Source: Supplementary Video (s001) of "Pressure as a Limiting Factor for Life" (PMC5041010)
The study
A concept paper discussing how extreme compression affects organisms, from bacteria to seeds, spores, Artemia cysts and tardigrades ("water bears"). In the tardigrade work it cites, animals in a dormant (cryptobiotic) state were held at 7.5 GPa with large-volume pressure equipment, returned to ambient pressure and given water.

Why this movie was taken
It documents a tardigrade from this work. The paper describes a still from it as an animal held at 7.5 GPa for 12 h and then given water. The file is edited footage: its first usable frame shows hands and metal and grey block-shaped equipment, probably the pressure apparatus (not labelled), and its last shows one animal on a dark background. No genotype, fluorescent marker or stain is mentioned; the colours appear to be those of ordinary light imaging. The species, scale, frame interval and time since water was added are not given, and it is unsure whether every animal shown had the same treatment.

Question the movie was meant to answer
What is the condition of a tardigrade after pressure exposure and addition of water, and does it show any movement?

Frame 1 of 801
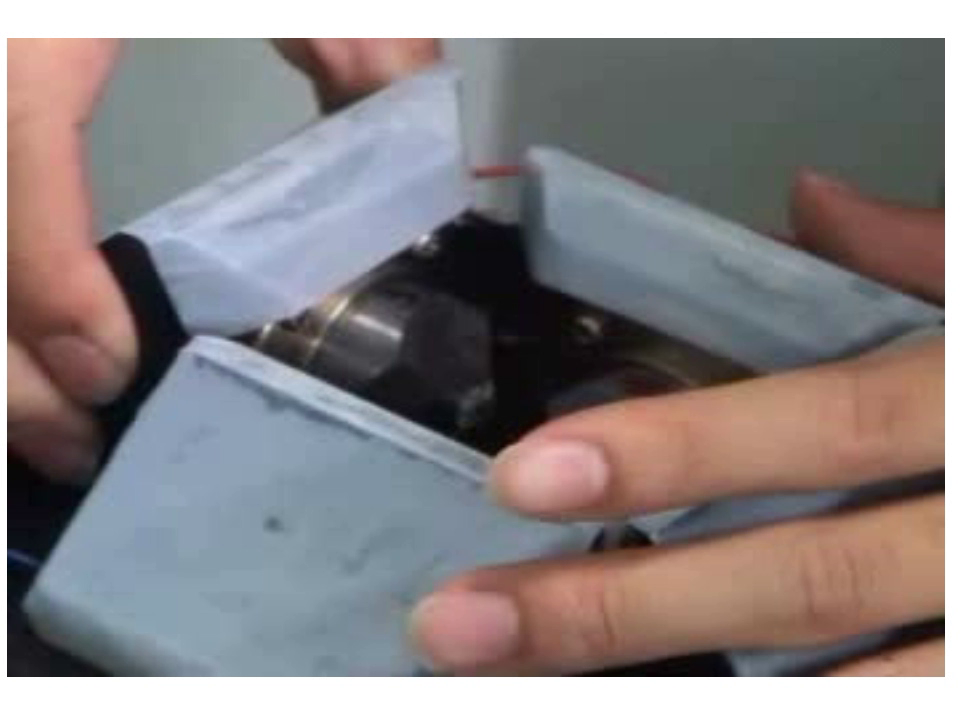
The biological system is a tardigrade, a sub-millimetre animal with a cuticle, four pairs of clawed legs, a muscular sucking pharynx, and a fluid-filled body cavity that serves as a hydrostatic skeleton. Its muscles pull on the cuticle against that fluid, so walking needs water, intact membranes, ATP and working nerves. When tardigrades dry slowly, they are known to draw in their legs, contract into a "tun" and all but stop metabolism. Protective, largely disordered proteins, with trehalose in some species, probably hold membranes and proteins in a glass-like matrix.

That dryness is what the experiment tests. At 7.5 GPa liquid water would freeze to dense ice at room temperature, and far lower pressures unfold proteins and stiffen membranes in hydrated cells. A tun has little free water to freeze and few molecules mobile enough to rearrange, so its structure might survive. Rehydration then asks whether cells can reseal, restart metabolism and drive muscle again.

No animal is visible yet, so its state cannot be judged. Hands hold grey blocks around metal pieces with flat-cut faces, probably the anvil assembly of the press; whether a sample is being loaded, removed or merely demonstrated is unclear. Any tardigrade inside would presumably be dormant.

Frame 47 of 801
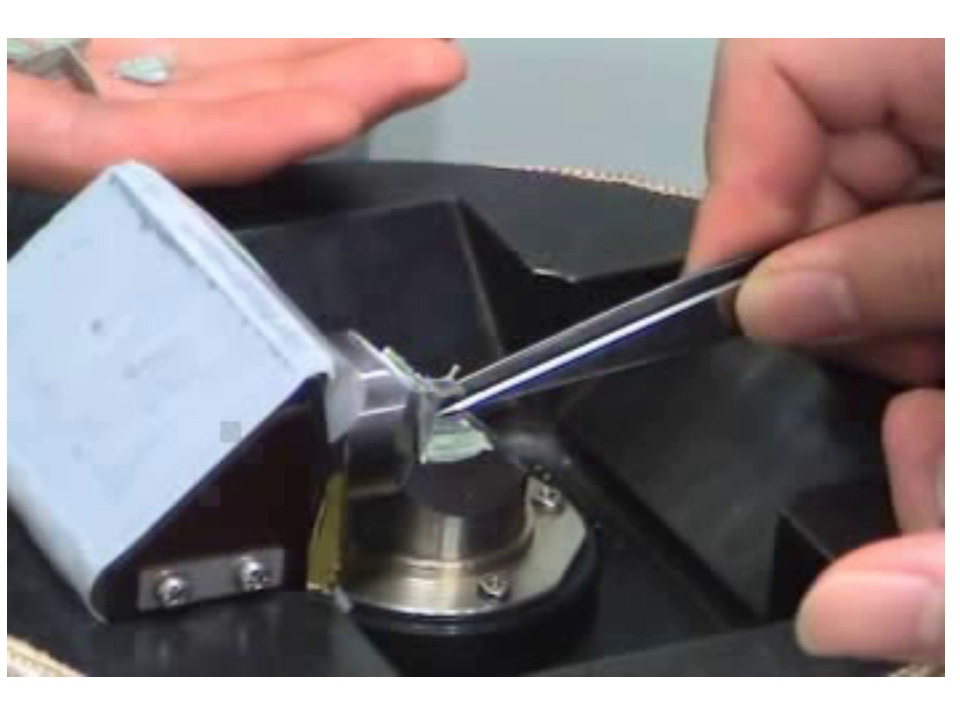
Any tardigrade in this assembly has probably come back to ambient pressure but is still a dry, dormant tun, because no water has been added in view. The sequence now favours recovery over loading, which the first note left open. A wedge carrying its anvil is lifted away, and after a cut, tweezers grip a pale, thin-edged piece wedged between the remaining anvils while similar fragments lie in an open palm. The piece is probably squeezed gasket or pressure medium. No capsule or animal can be identified.

Pressing from several sides approximates uniform compression. In this group's published work, the animals sat in a small capsule of perfluorocarbon liquid, which spreads force evenly, as long as it stays liquid, without wetting the tun. Even squeezing packs molecules closer without shearing the body, so a dry tun could spring back on release. Whether its membranes and proteins did so cannot be known until water lets them work again.

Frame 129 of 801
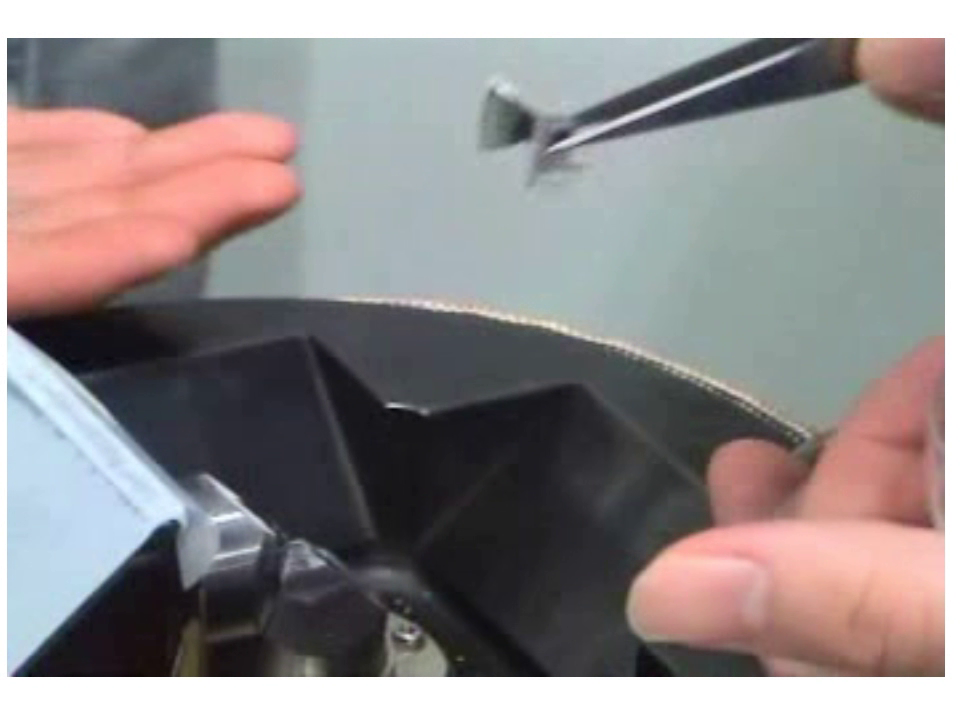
Any tardigrade in this assembly is presumably still a dormant tun, now leaving the press, with no water added in view. The pale piece comes away as one connected, finned body, lifted off the anvil tip by tweezers. It is probably solid pressure medium squeezed into the gaps between the anvils, perhaps with the sample still at its core, though no capsule or animal can be made out.

The fins suggest the outer material flowed and sheared, so the tun's survival would depend on the softer filling around it. Perfluorocarbon liquids are known to stiffen into solids within a few GPa, so if one was used, the tun probably bore some uneven stress too. Without active metabolism it could not have repaired damage during compression. Any torn membrane or misfolded protein would wait, hidden, until water returns.

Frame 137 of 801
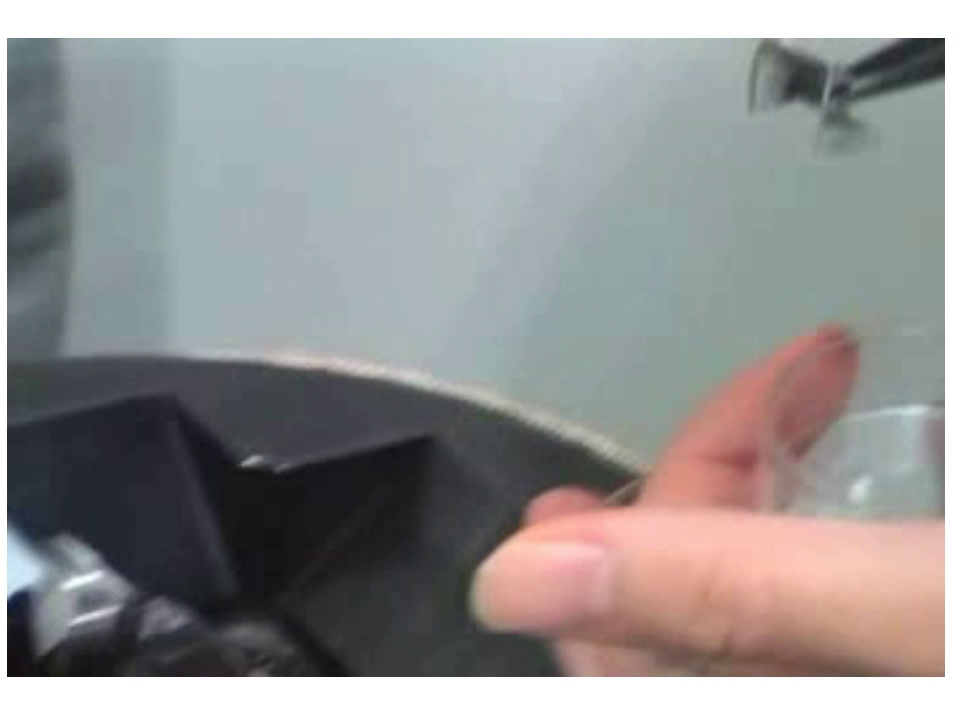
Any tardigrade inside the compressed body is probably still a sealed, dormant tun, and nothing here shows it waking. The finned piece stays whole in the tweezers while the view shifts to a clear container held in the other hand, so the sample is probably about to be collected. A pale band inside the container could be liquid or just its base or far wall, and the piece has not entered it.

Even if the container holds water, the tun would not necessarily start to rehydrate on contact. The solid medium and any capsule wall would have to be opened first. Perfluorocarbon, if used here as in the group's published work, barely mixes with water and would have to drain or evaporate from the cuticle. Until water reaches the body and loosens its glassy interior, metabolism and muscle should stay stopped, so the lack of visible life says nothing yet about survival.

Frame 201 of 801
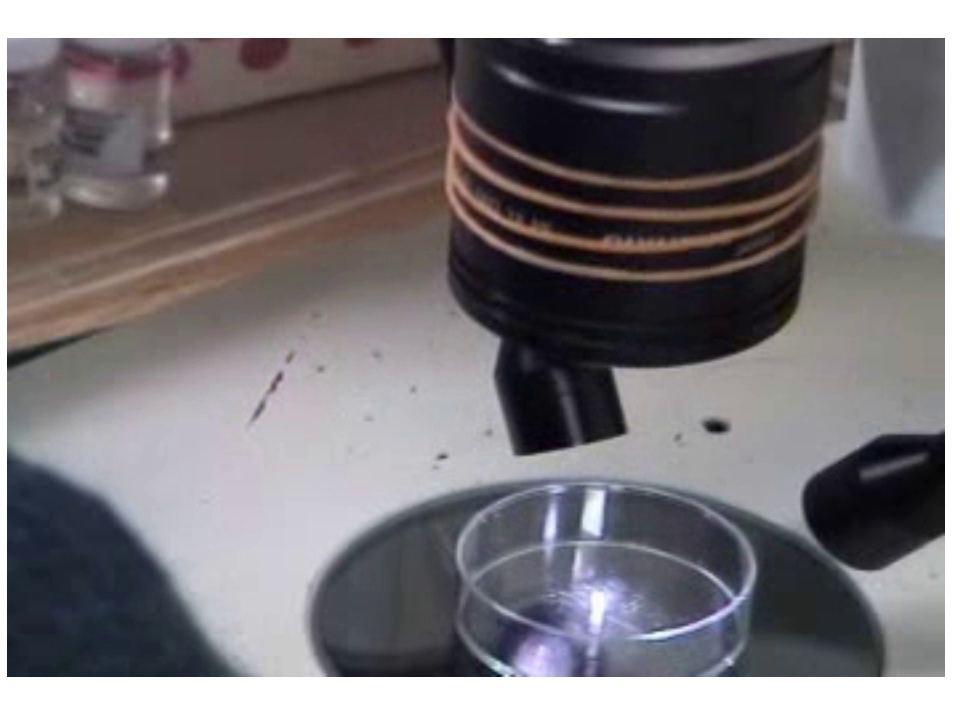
Any tardigrade in the sample is probably still a dormant tun, but it has moved from the press to where it can be found and given water. The tweezers lower the finned body into a clear dish with no splash or ripple, so the pale band I thought might be liquid was more likely the dish's base or wall. After a cut the body lies face up and whole: thin fins flare like a square funnel around a small, flat central block. The fins are probably medium squeezed out between the anvils, and the block the part that an anvil face pressed directly, so any capsule is probably still sealed inside it.

After another cut, a lit dish stands under what looks like a dissecting microscope. That cut hides whether the block was opened, and no animal or added water can be made out.

The next evidence needs careful reading. When water reaches a tun, its dried proteins and cuticle can soak it up and swell even if its cells are dead, so unfolding legs alone would not prove survival. Coordinated stepping would be stronger, because nerves and muscles must restore ion gradients and ATP. In other work revival takes minutes to hours, often longer after damage, so early stillness would not prove death.

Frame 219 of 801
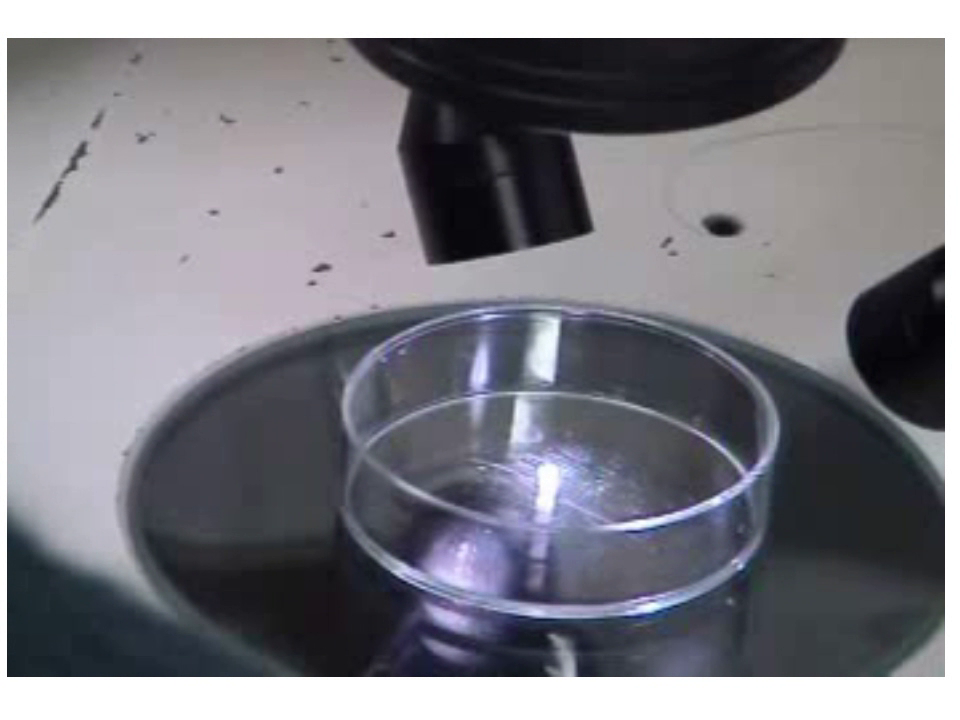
The tardigrade's state cannot be read here, and no biological change is visible. The view only closes in on the lit dish under the microscope, and the finned body is no longer apparent in it. Either the tun was freed from that body during the cut, or this is a different dish. The bright speckling on the dish floor looks like glare on scratches or residue and cannot be taken for animals. I also cannot tell whether a clear layer of water is present.

A tun, usually a few tenths of a millimetre or less, would not be expected to show at this scale. That small size matters for recovery: once water touches the cuticle, it has only a short distance to travel to reach every cell. A slow revival would therefore probably reflect the time needed to restore membranes, ion gradients and ATP, and to repair damage, more than the time needed for water to soak in.

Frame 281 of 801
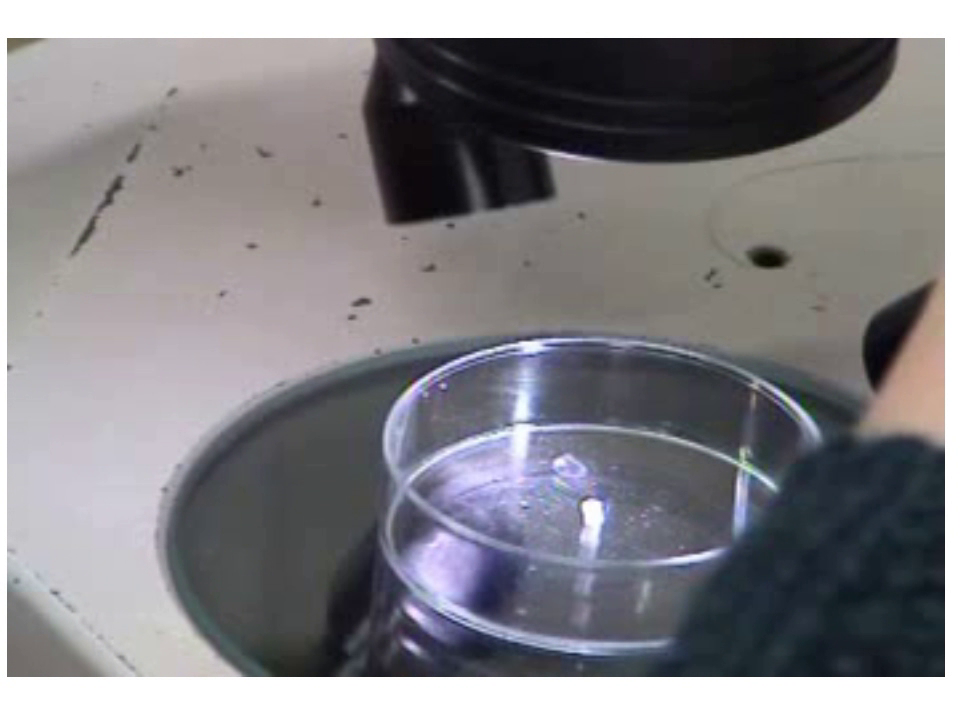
The tardigrade itself still cannot be seen, so its state is unchanged as far as this movie shows, but it may now be in or near water. A small, clear, rounded patch stands out on the dish floor once the arm reaching in cuts the glare. It was probably there already, masked by reflection, so my last note was wrong to treat the floor as only scratches or residue. It could be a water drop holding the animals, but a clear piece of capsule or a residue ring would look similar, and no water is seen being added.

If it is a drop, rehydration may already have begun. The riskiest step comes early: as water returns, membrane lipids loosen again and cells can leak ions before their membranes reseal. A shallow drop would also help later, because tardigrades have no gills or lungs and take oxygen through the cuticle to fuel renewed ATP production.

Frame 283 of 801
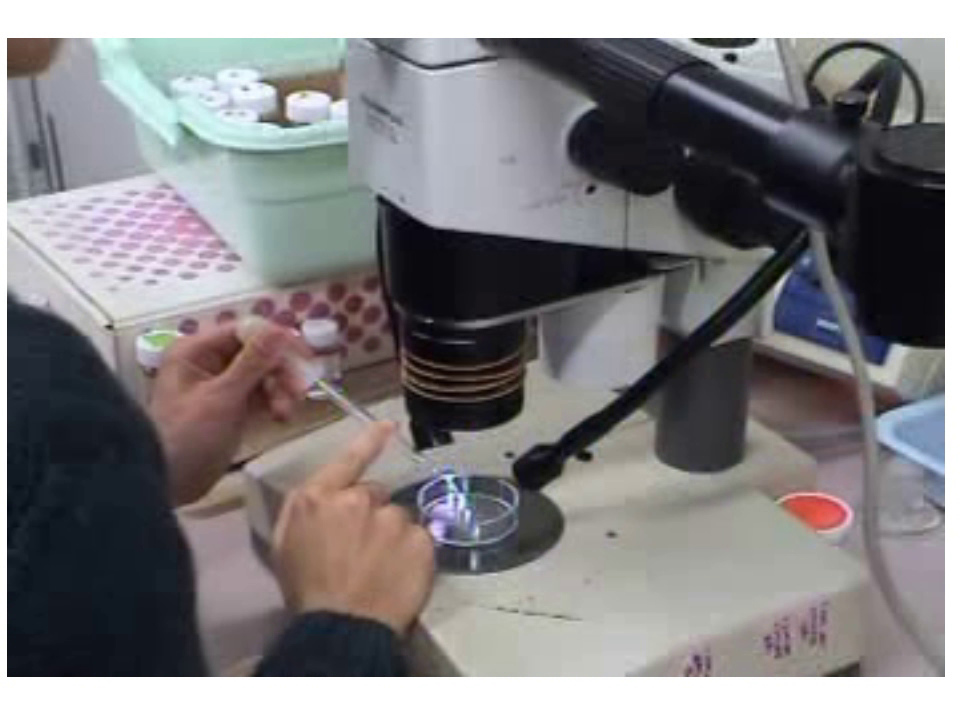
The tardigrade is probably at, or close to, the step that ends dormancy, though it remains too small to see. After a cut, a thin clear tube with a pale, bulb-like end, probably a dropper pipette, is guided toward the dish under the microscope. It could be adding water or drawing animals up for transfer; no drop is seen leaving it. If this is the first water, the patch I suggested might be a drop was more likely capsule material or residue.

Water would first soften the tun's glassy interior, letting molecules move and react again. In other work, many tardigrades tolerate sudden wetting better than sudden drying. Fresh water still poses a challenge: the body holds more solutes, so osmosis keeps drawing water in after the tissues are rehydrated. Living cells must restart ion pumping to control that inflow, whereas a pressure-damaged animal might swell and stay limp.

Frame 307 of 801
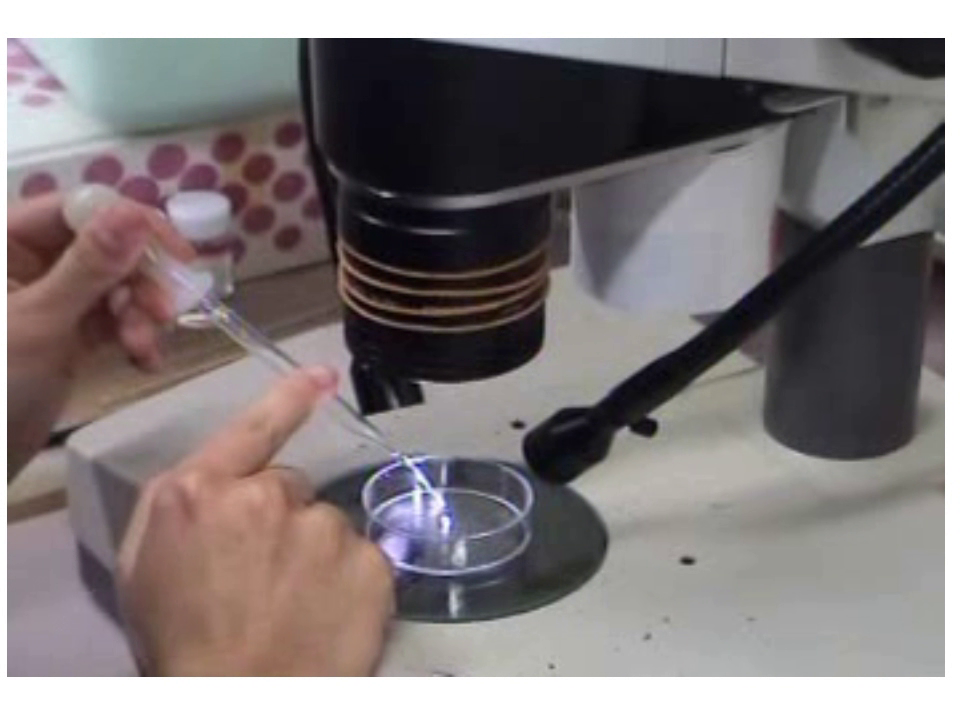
The tardigrade's state has not visibly changed, but the means to end its dormancy is now at hand. The tube I called a probable dropper is clearly one, and its narrow lit tip now appears to reach inside the dish rim. No drop forms or falls and no liquid level rises, so water delivery remains likely rather than shown, and the pipette could still be there to collect animals.

If water is reaching a tun, the first changes would be passive. In other work, the protective proteins that gel or solidify during drying disperse again as water returns, freeing enzymes and membranes to work. Restarting respiration then carries its own risk, because disturbed mitochondria can release reactive oxygen before antioxidant defences are fully active. A pressure-stressed animal may therefore face new damage just as repair becomes possible.

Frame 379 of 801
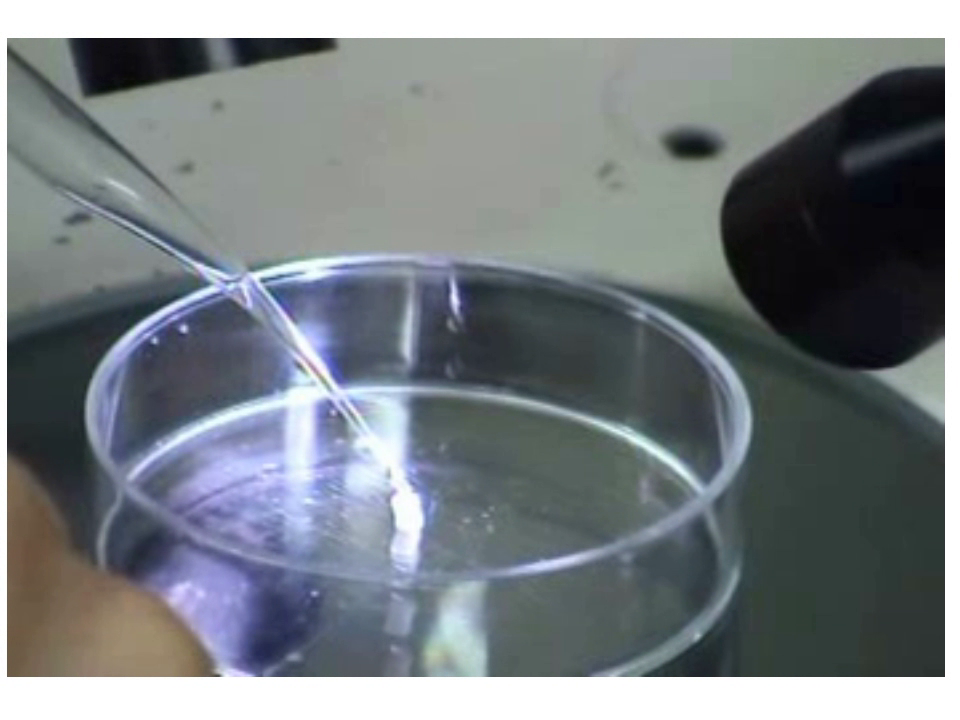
The tardigrade shows no visible change, and this interval is mostly a closer view of the same step. The pipette tip is now clearly inside the dish, held nearly still close to its floor, which suggests a small volume is being placed at, or drawn from, one chosen spot. The bright blob at the tip is probably the lamp's reflection, because a similar one shone on the floor before the pipette arrived, and it does not spread as a growing drop would. Delivery of water is therefore still not shown. Tiny bright specks lie nearby; they could be residue, bubbles or sample, and none can be called an animal.

If water is reaching a tun there, the cuticle probably sets the first pace. In other work, tun formation folds the more permeable cuticle inward, slowing water loss. Wetting would have to soften and reopen those folds, so water entry should speed up as the body expands, before any muscle can pull.

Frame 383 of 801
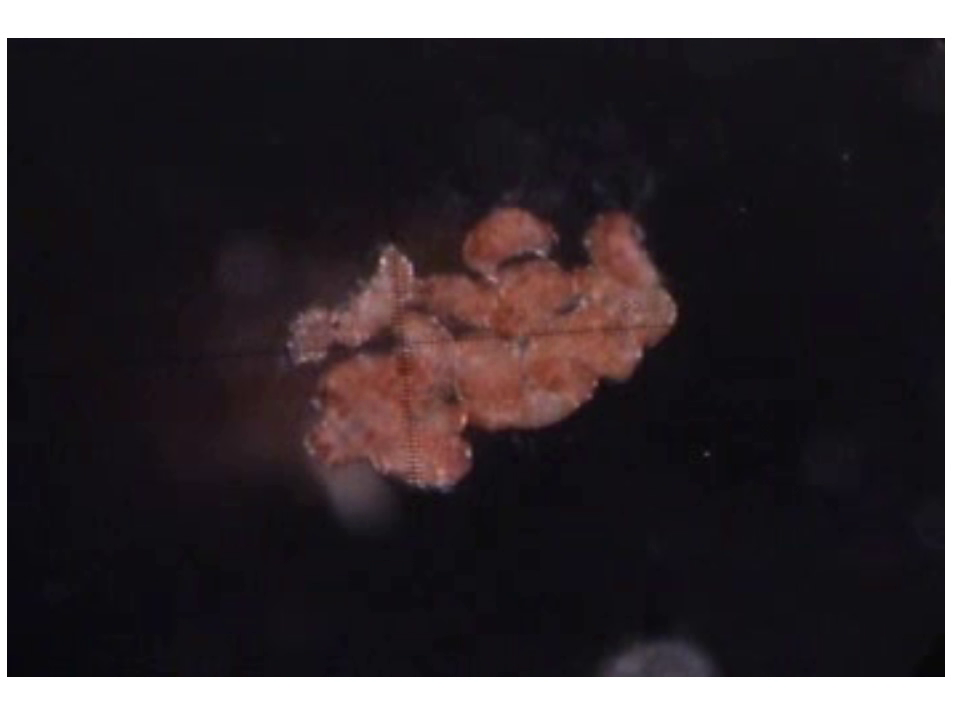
The tardigrades are probably visible for the first time, as a tight clump of contracted, still bodies. After a cut to a microscope view, rounded lobes of similar size press against one another with no clear legs or claws, which fits several tuns packed together by drying or by compression in the capsule. I had written as if there were a single tun. A torn or folded single animal, or debris in the mass, can't be ruled out, and the eyepiece scale can't be read without the magnification.

The lobes keep strong pigment, so much of the body material is apparently still in place, but a dead tun could hold its pigment too. In other tardigrades such pigments include carotenoids, which may limit oxidative damage on revival. Whether the clump is already wet is unclear. If water is arriving, outer animals should rehydrate before those sealed inside, so recovery may be uneven.

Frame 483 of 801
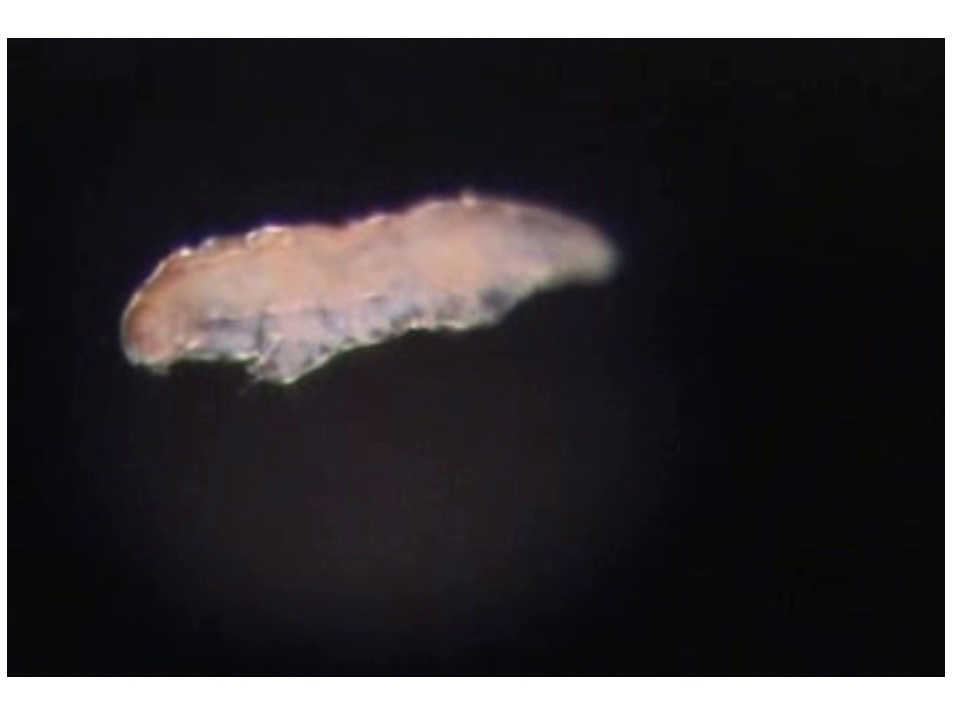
A tardigrade is now moving, probably under its own muscle power. The clump stays still until a cut, then a single unfolded animal appears with legs along its underside. One end, perhaps the head, begins raised and bent out of focus, then lowers and reaches forward into a taper while the other end barely moves. Drift would carry the whole body, and swelling would not readily straighten one end like this. The apparent lengthening is probably mostly unbending.

Tardigrades have no circular body-wall muscles. Probably lengthwise muscles along the back relax while others pull, and body-fluid pressure re-extends the front. That would require sealed membranes, ATP and nerve control.

The legs are stroking too. The leg nearest the rear group reaches out, then sweeps toward the tail by about a sixth of the body length within roughly eight frames, and the legs ahead of it make similar rearward sweeps at other moments. That is the direction of a walking power stroke and needs leg muscle. Whether the strokes follow a repeating order cannot yet be judged from so few.

The cut hides the revival itself, and whether this animal came from the clump or had the same pressure treatment is unknown.

